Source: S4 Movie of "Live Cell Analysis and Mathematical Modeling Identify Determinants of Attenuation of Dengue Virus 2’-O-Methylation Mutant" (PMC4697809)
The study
The authors use live-cell imaging and mathematical modelling to follow dengue virus replication and spread together with the interferon response in A549 cells, a human lung-derived line that can produce and respond to interferon. They compare a wild-type reporter virus with a mutant.

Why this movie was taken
It shows the mutant; a companion movie shows the wild type. Ordinary A549 cells (no green reporter) were infected with DENV-faR E217A, a dengue virus type 2 reporter whose NS5 change impairs 2'-O-methylation of the viral RNA. The dose was low (MOI 0.2 TCID50 per cell). The virus encodes the far-red protein TurboFP635 (faR, shown red), fused to a capsid fragment containing a nuclear localization sequence; red reports viral protein expression. Single panel: brightfield (grey) overlaid with faR. One image every 30 min; the printed clock runs from 2 to 74 h post infection (the caption says until 72 h). No scale bar. The virus is not named in the frames; identification rests on file order and caption.

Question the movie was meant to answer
Does the viral reporter appear in the cells, when and in how many, and does this change over the recording?

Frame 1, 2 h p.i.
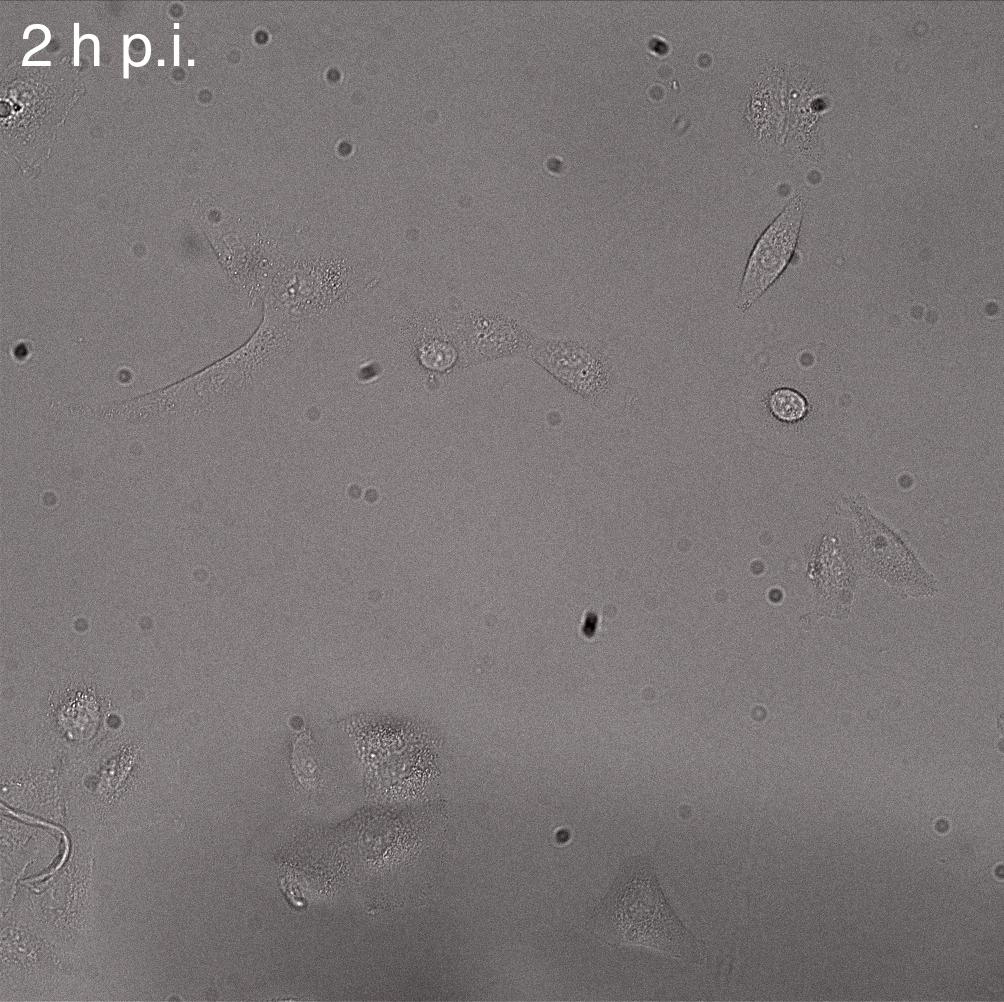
These A549 cells, a lung epithelial line, can both host dengue virus and defend against it. After entry by endocytosis, the viral RNA is translated into a polyprotein at the ER, then copied by NS5 and its partners on remodelled ER membranes. NS5 also 2'-O-methylates the RNA cap, which makes it resemble host mRNA. From other work, capped RNA lacking this mark is sequestered by IFIT1, an interferon-induced protein, and so is kept from being translated (PMC3789756); in some coronaviruses such RNA also alerts the sensor MDA5 (PMC10485632), which may or may not carry over to dengue. The E217A mutant should therefore enter and begin translation normally, but lose ground once interferon acts in the infected cell or its neighbours. TurboFP635, made with the viral proteins and drawn to the nucleus, reports how far translation has gone.

At 2 h no cell shows faR signal, as expected: incoming genomes are few, and the reporter must be made, accumulate and mature, so infected and uninfected cells cannot yet be told apart. About twenty cells are sparsely scattered, mostly flat and spread, some spindle-shaped or touching in small groups. One isolated cell has a thick, round centre inside a very thin skirt of cytoplasm, so it is attached and probably still spreading. There is ample room to proliferate, and at this low dose probably only a minority received productive virus.

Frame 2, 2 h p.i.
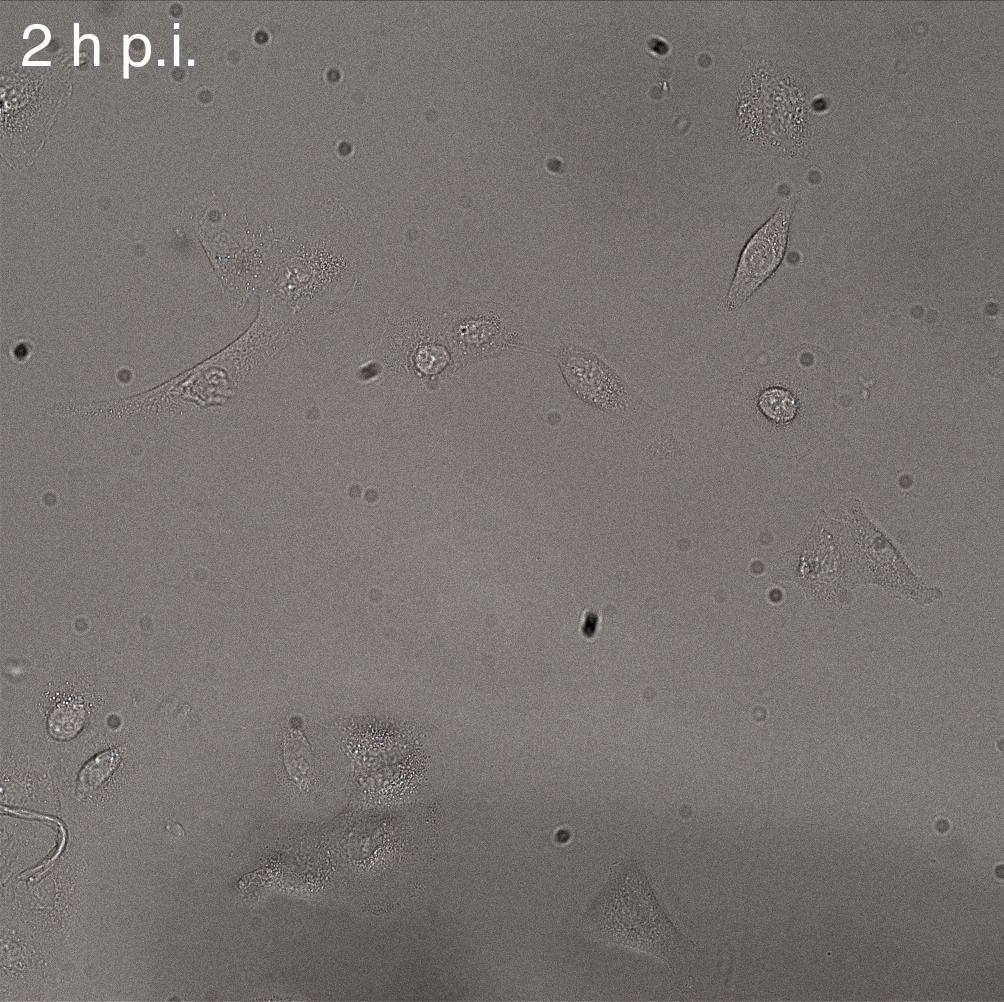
The A549 cells are crawling while any incoming virus remains silent at the reporter level. Within this interval, too short for the printed hour to change, one cell of the central chain pulls away from its neighbour. It leaves thin strands between them, probably retraction fibres or a stretched membrane tether, and a faint, flat protrusion lies ahead of it. This fits ordinary actin-driven migration, with protrusion at the front and adhesions releasing late at the rear; nothing ties it to infection. The spindle-shaped cell shifts only slightly, and the isolated cell with the thick, round centre keeps its thin skirt, so it is spread rather than detaching.

No cell shows faR. That does not distinguish failed entry from early translation below detection, and it says nothing yet about restriction of the mutant.

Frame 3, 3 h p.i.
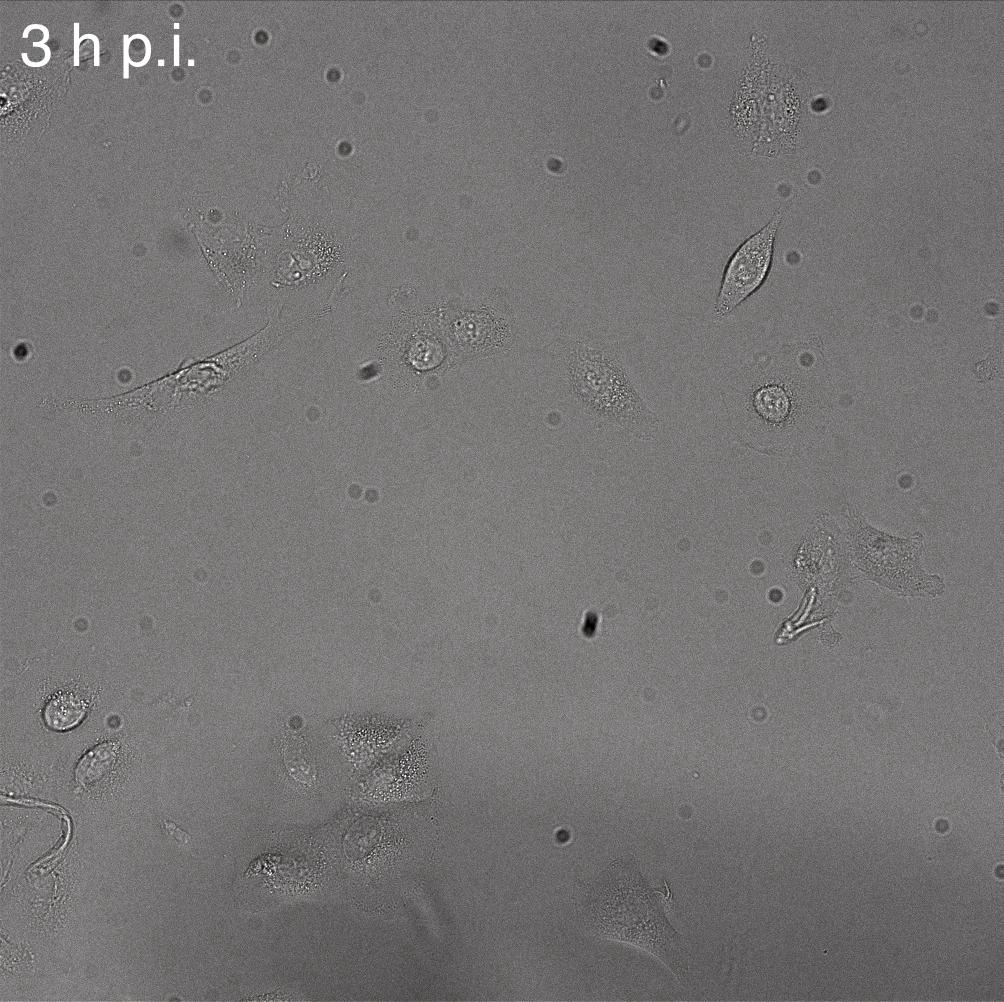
The A549 cells keep remodelling their edges and adhesions while any infection stays below reporter detection: no cell shows faR at 3 h. In the central chain, the strands behind the separated cell are gone. Its body has broadened rather than advanced much, suggesting that the last rear attachments let go and the cell respread. The long cell beside the upper pair has narrowed where its arm met them, leaving a thin, drawn-out end, probably by actomyosin contraction as that contact loosened. In the right-hand pair, one cell has exchanged a tapered outline for broad lobes around a concave edge, as expected when actin-driven protrusions advance between adhesion sites.

A sharp, V-shaped structure now lies on its partner. It arrives fully formed between two images, so it is more probably settled debris than a fold the cell has raised. In the lower cluster, the border between two cells is clearer.

Such motility is ordinary for sparse epithelial cells and does not reveal which ones carry virus, or whether interferon is already acting.

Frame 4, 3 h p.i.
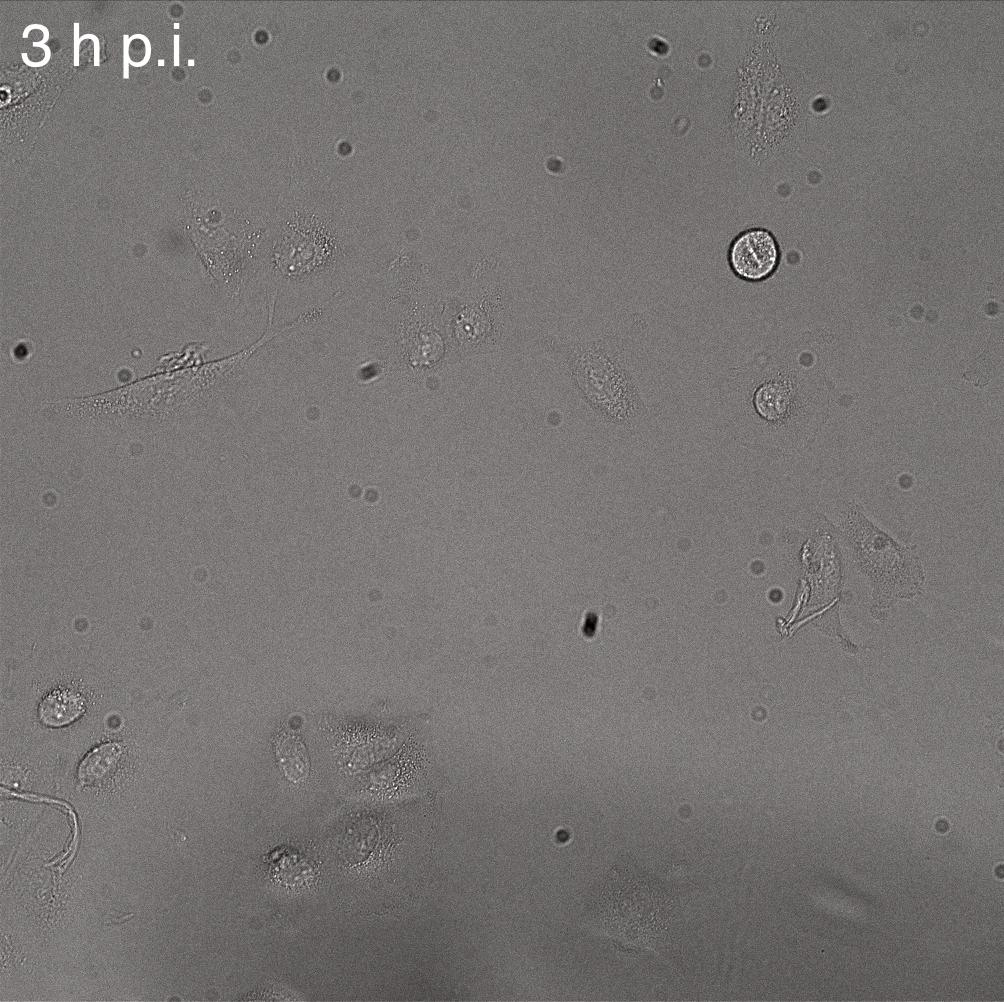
The spindle-shaped A549 cell has entered mitosis. Within about half an hour it has withdrawn both tapered ends and rounded into a sharply outlined sphere, with a narrow bar across its centre that is probably the metaphase plate seen edge-on. In other cells, CDK1 activity dismantles most adhesions while cortical actomyosin tension and osmotic pressure round the cell, making room for the spindle. The bar lies roughly perpendicular to the cell's former long axis, so the spindle probably lies along that axis, and daughters should separate in that direction. The speed and this internal order argue against death or detachment.

Elsewhere, the long cell has thinned its arm into fine branches. The ruffled mass that has lain on it since about half an hour into the recording has shifted to its upper edge. Like the V-shaped structure on the right-hand pair, it is displaced along with the cell beneath it, so both are probably adherent debris carried by moving cells rather than membrane folds.

No cell shows faR. The division shows that at least this cell is still cycling, but not whether it carries virus.

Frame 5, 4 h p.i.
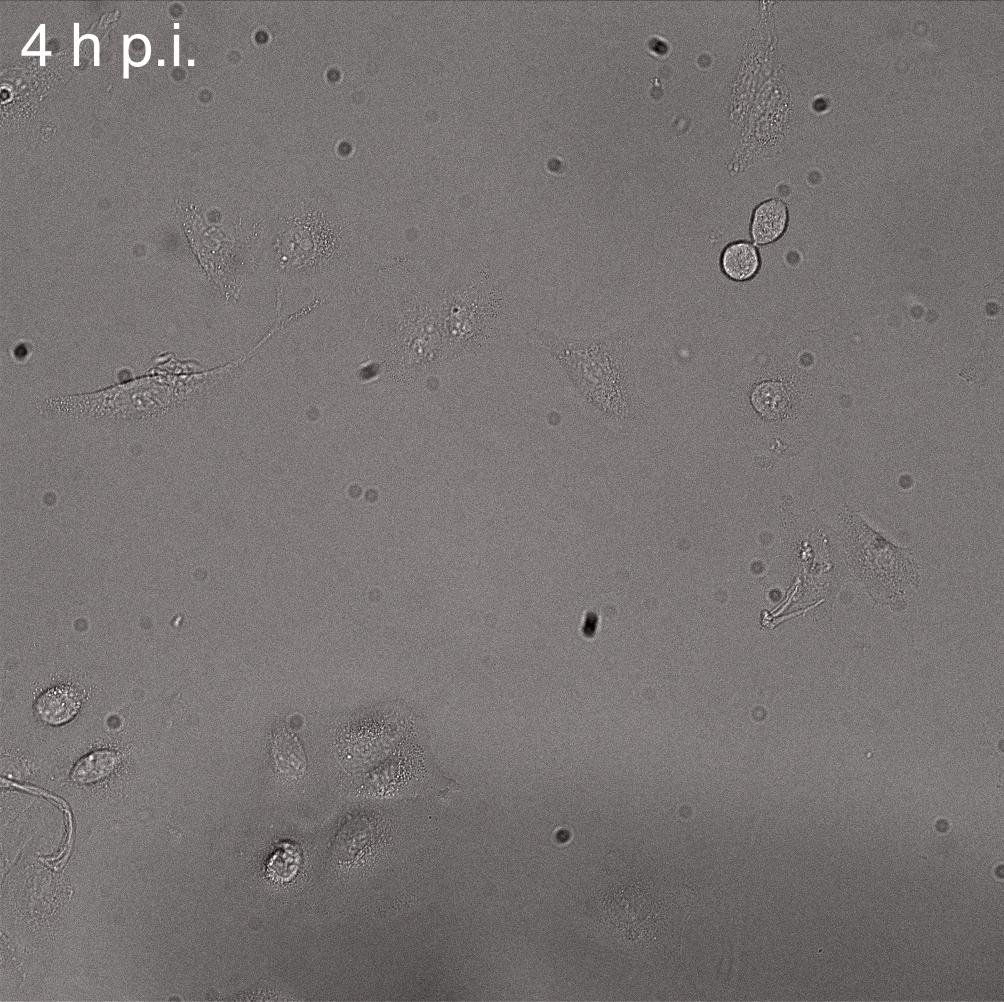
The dividing A549 cell has completed chromosome segregation and most of cytokinesis: two smaller daughters, one round and one slightly oval, now meet only at a narrow waist. They lie on either side of the former bar, along the axis predicted from it, which confirms the bar as a metaphase plate. In other cells, anaphase takes minutes, then RhoA drives an actomyosin ring that pinches the cell between the spindle poles. A thin midbody bridge probably still joins them, and neither daughter has respread.

In the lower cluster, another cell has drawn in its cytoplasm into a compact, high-contrast body with coarse internal clumps. It could be entering mitosis or contracting under stress; with no clear plate or fragmentation, I cannot decide. The long cell has lost most of its side branches, leaving one drawn-out tail, consistent with continued retraction.

No cell shows faR, so the mutant remains below reporter detection. The finished division shows that this cell's cycle machinery works, not that it is uninfected.

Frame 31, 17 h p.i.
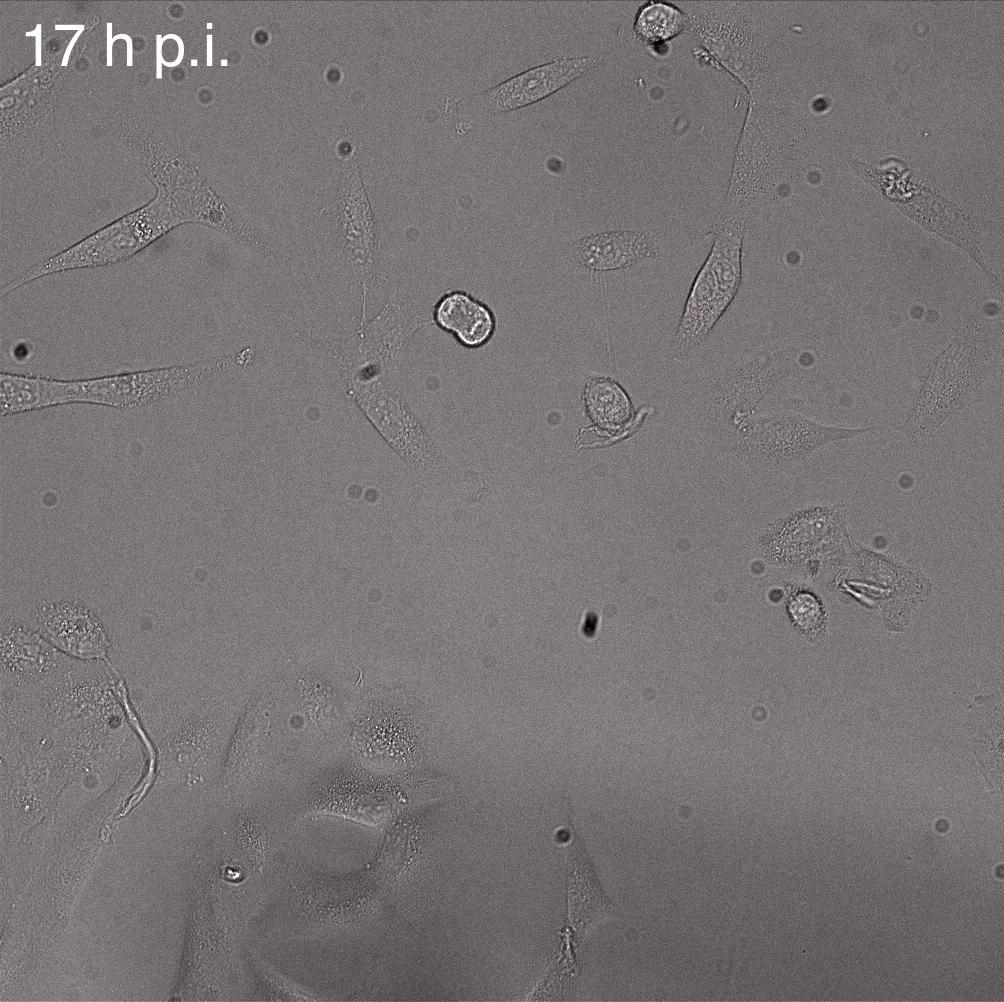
The A549 cells keep multiplying and migrating, while the mutant virus remains below reporter detection: no cell shows faR at 17 h. The roughly twenty cells have become about thirty-five, mainly through division: at least ten cells round and split between 4 and 17 h, with some migration into the field besides. The long cell is the first of these, rounding at about 4.5 h and splitting by 5 h into two daughters that bleb before respreading. One central cell, flat half an hour before 17 h, is now a pinched body with two bright bars, probably separated chromatids in late anaphase with the cleavage furrow closing. So many cells still cycle, and no widespread arrest or death is evident.

Many cells are long and spindle-shaped with trailing tails, as expected of motile cells with room to crawl. The compact cell of the lower cluster did not die: it had respread by 5 h, rounded again at 5.5 h and was flat by 6 h. Whether it divided is unclear. The small refractile body beside it was already there before it contracted, so it is debris rather than a remnant.

The absence of faR does not yet demonstrate restriction. In other work, dengue proteins often become readily detectable only around a day after infection, and TurboFP635 must also accumulate and mature. Few productive infections, slow expression or early interferon action all remain possible.

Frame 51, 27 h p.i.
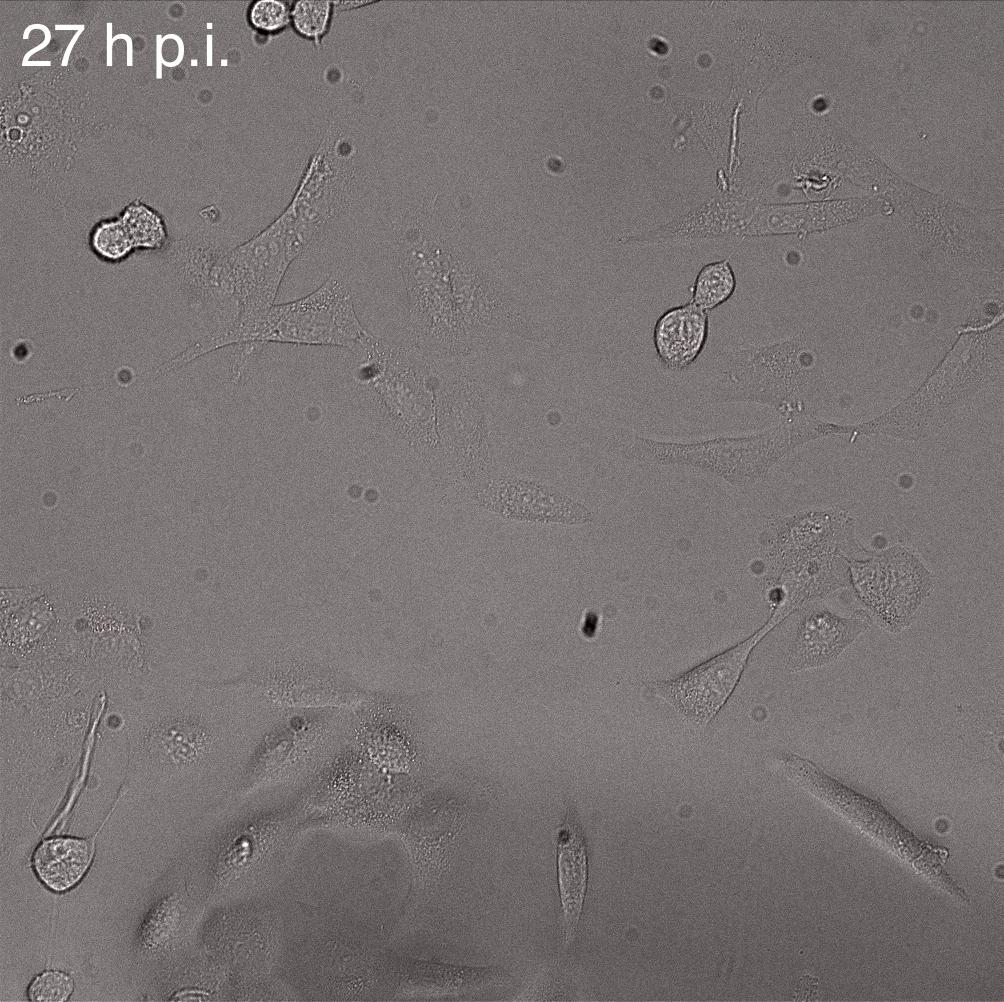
The mutant virus has still not reached reporter detection at 27 h. A very faint speckling over one flat, granular cell in the left-hand cluster might suggest TurboFP635, but signal of this strength has come and gone in that group since about 10 h without building up. It is more probably autofluorescence or image noise than viral protein, which should accumulate.

The culture is still cycling. An upper-left cell rounded, split within about half an hour, and its daughters are already losing their round outlines; a pair at the top edge has just divided. The cell at the end of the long, bent refractile fibre has rounded up on taut strands, probably entering mitosis.

On the right, one mitosis has gone wrong. A single cell rounded at about 23 h with a branched, three-armed bright figure inside, probably chromosomes on a tripolar spindle, and by 24.5 h it had cleaved into three bodies. One furrow then regressed: two of the three merged by 26 h into a larger cell holding two elongated bodies, probably nuclei, still joined to the third. In other cells, extra centrosomes are a common cause of such divisions, and tumour lines are prone to them. Nothing links this one to virus.

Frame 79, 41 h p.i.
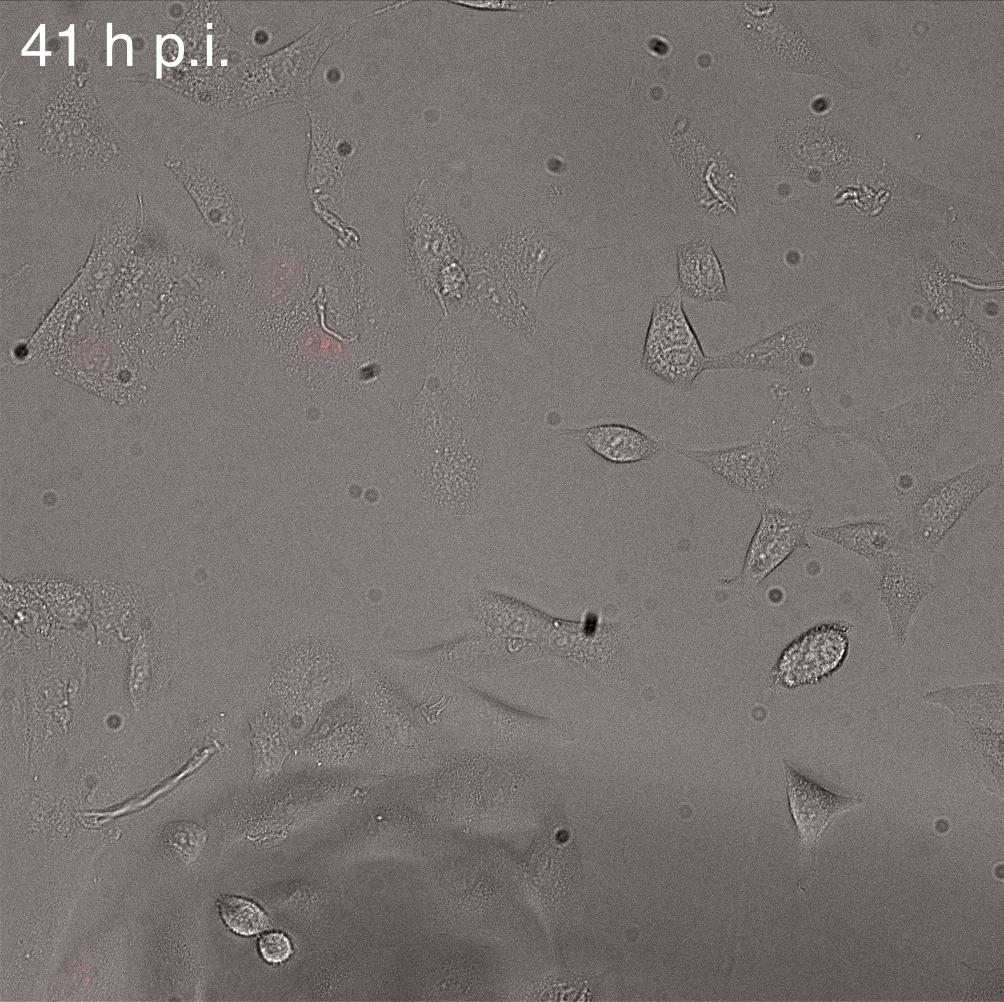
The mutant virus is now expressing its proteins in four A549 cells. TurboFP635 first rises above background at about 36 h in a central flat cell, and three more follow by 39 h: its neighbour just above, one cell in the large left-hand group, and one near the lower-left edge. All four persist and strengthen to 41 h, and the first remains the brightest, so they are not noise. The patches sit over rounded, probably nuclear, regions of flat cells, as expected for a reporter carrying a nuclear localization sequence. Losing 2'-O-methylation therefore does not abolish viral translation. The near-simultaneous start in separate cells suggests first infections by the original dose rather than spread. The low number and dim signal could reflect that dose, slow replication or interferon restriction.

Most cells remain negative, and several divide between 39 and 41 h, each splitting and largely respreading within about an hour. No reporter is visible in those dividers. One rough, oval cell instead stays compact without dividing, possibly under stress.

